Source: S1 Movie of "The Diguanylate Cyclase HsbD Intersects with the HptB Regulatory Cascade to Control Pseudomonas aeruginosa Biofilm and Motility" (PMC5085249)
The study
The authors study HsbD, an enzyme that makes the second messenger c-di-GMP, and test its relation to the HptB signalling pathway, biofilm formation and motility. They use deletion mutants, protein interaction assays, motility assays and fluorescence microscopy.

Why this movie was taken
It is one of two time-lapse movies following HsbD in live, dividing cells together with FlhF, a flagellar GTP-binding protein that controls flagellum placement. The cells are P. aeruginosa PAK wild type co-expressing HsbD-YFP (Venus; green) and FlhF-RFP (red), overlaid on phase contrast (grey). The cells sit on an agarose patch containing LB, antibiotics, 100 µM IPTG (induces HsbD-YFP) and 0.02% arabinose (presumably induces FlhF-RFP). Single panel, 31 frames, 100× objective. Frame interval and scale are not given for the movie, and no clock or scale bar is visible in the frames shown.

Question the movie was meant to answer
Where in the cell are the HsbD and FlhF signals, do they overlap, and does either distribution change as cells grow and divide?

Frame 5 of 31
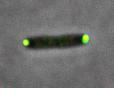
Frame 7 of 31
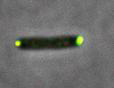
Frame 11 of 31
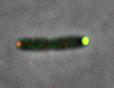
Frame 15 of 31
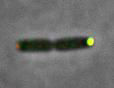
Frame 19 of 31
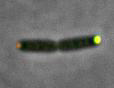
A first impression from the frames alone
The gap in HsbD at one old pole matches the constriction period, as if the poles compete for a shared pool until the septum closes. HsbD-YFP drains from this pole over about frames 5-11, stays low while the neck deepens, begins rising at about frames 20-23, and builds a bright HsbD-rich focus by frames 28-31. The return starts as the neck becomes very thin and strengthens once the daughters slip apart. Inference: while the cytoplasm is continuous, the stronger pole could act as a sink and starve the weaker one. Septum closure would then cut off the sink, and the compartment's own new or diffuse HsbD would collect at its own old pole. This would make cytokinesis the reset switch without any dedicated recruitment signal. A timed change in HsbA, HptB or a polar anchor is the main alternative. The loss recurs in the companion cell but strong recovery does not, so generality is open.

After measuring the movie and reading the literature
One pole loses HsbD, then regains it
In both dividing Pseudomonas cells filmed, the enzyme HsbD leaves one end before the cell visibly pinches, and in the one cell followed through separation it returns at about that time; the source paper already reports this, and whether the two ends compete for a shared supply until the wall closes was not tested.

First, what could not be done: no movie marks cytoplasmic sealing, blocks septation, follows one pool of HsbD, or changes HsbA or HptB. The proposed cause, competition between poles ended by septum closure, is therefore untested.

What is seen: HsbD, a c-di-GMP-making enzyme, begins at both poles. In the main movie the left pole falls from about 6,500 at frame 5 to 1,353 at frame 11, stays near 1,230, and climbs from about frame 19.5 to 4,935 at frame 31. The result survives ten measurement choices. FlhF stays visible at that pole. Loss occurs in 2 of 2 cells; strong return in 1 of 2, because the companion movie ends before its daughters separate.

The match with constriction is only partial. The neck starts narrowing at frame 8.75, after HsbD began leaving at 4.75; in the companion cell the order is the same, 5.25 then 14.5. Constriction does not precede the loss in either cell. Refilling begins between the neck's optical floor (frame 15) and daughter hinging (frame 22). Septum closure may lie in that interval, but phase contrast cannot place it, and another onset estimate allows frames 19-26.

Do poles compete? In the main movie the strong pole is clipped throughout, so its gain is unmeasurable. In the companion, weak falls as strong rises, which first looked like transfer. On checking, gain over loss ranges from 0.12 to 5.8 with measurement choice, and the strong focus is clipped in frames 5-13. I withdraw the conserved sum. Against competition, the companion's strong focus later shrinks under all ten choices with little refilling of the weak one, although bleaching is not excluded. In the main movie diffuse HsbD falls in both daughters alike, so no local pool is visibly spent, though that test has little power.

I lean, at about even odds, to a timed change in retention at the younger pole. The hptB mutant's 51% two-focus cells against 15% shows that signalling influences second-pole occupancy, but the authors think HptB does not affect the dynamics, which counts against it as the clock.

The source paper already reports the loss and return in this cell (Fig 9C). What remains is a small correction, that loss starts before visible constriction in 2 of 2 cells rather than on completed septation, plus an untested mechanism. RomR and PopZ are known division-linked relocations. Photoconverting one HsbD focus with a sealing marker would decide it.

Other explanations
1. Shared-pool competition reset by septum closure (first reader), about 20%. FOR: in S2 weak falls as strong rises, rho -0.95 in frames 4-11 (n = 8 consecutive frames, window chosen after seeing the trend); S1 refilling (1 cell) falls between optical neck floor and hinging. AGAINST: the apparent transfer is not quantitative. The S2 gain/loss ratio runs from 0.12 to 5.8 with disc, background and window, and the strong focus has 3-11 clipped pixels in frames 5-13, so my earlier statement that the sum is conserved is withdrawn. In S2 both poles first rise together (frames 1-4, not significant, p = 0.2); in S1 two bright foci share one continuous cell for at least 4 frames; S2's strong focus shrinks without refilling the weak one; S1 shows no left-specific diffuse depletion during refilling (left minus right -1.3, SD 2.4, frames 29-31), though this test is weak.

2. Local turnover plus new IPTG-induced synthesis, about 25%. FOR: plasmid expression induced on the pad; S2 summed foci rise early (3,723 to 5,844, frames 1-4); no local pool visibly spent. AGAINST: simultaneous opposite changes in S2. Not testable without photoconversion.

3. Focus, bleaching or display as the cause of the single-pole loss, about 5%. AGAINST: green-only, one pole, 2 of 2 cells, visible in the authors' separate channels and profiles, and reversed in S1. Bleaching may still explain slower declines.

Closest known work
Nearest: PMC5085249 (source, opened): the same cell, loss and return. What is left as new: a measured order (loss before visible constriction, 2 of 2 cells) and an untested mechanism.
PMC11255338 (opened): M. xanthus RomR leaves the old poles late in cytokinesis and is allocated evenly to daughters, dependent on DmxA; it goes to the division site, unlike HsbD.
PMC5553026 (opened): A. tumefaciens PopZ moves from old to new pole after division; photoconversion proved relocation over proteolysis, the test missing here.
PMC3861689 (opened): P. aeruginosa Pch at the flagellated pole via CheA, unequal inheritance; no transient loss in passages read.
PMC10212136 (word search only): no match for HsbD.
PMC7033161 (abstract only): DgcP and FimV.
The Caulobacter compartmentalisation search was refused at the limit, so the idea of septum closure as a switch was not checked there.

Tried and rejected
Conserved summed HsbD in S2 as evidence of transfer: withdrawn after the robustness check; it depends on disc size, background and window, and on a focus clipped in frames 5-13. Gaussian wing-fit of the clipped S1 focus: noisy (8,000-12,600). Strong-pole gain from Fig 9C profiles: no obvious rise, too coarse. Left-right diffuse depletion in S1: no clear difference, low power, frame 25 mis-split. Bleaching check: inconclusive, since S2 diffuse green is flat but S1 diffuse green falls 3-4% per frame in both halves. S2 refill breakpoint: ill-defined, unused. Frozen frames: none. S9 EPS unavailable.

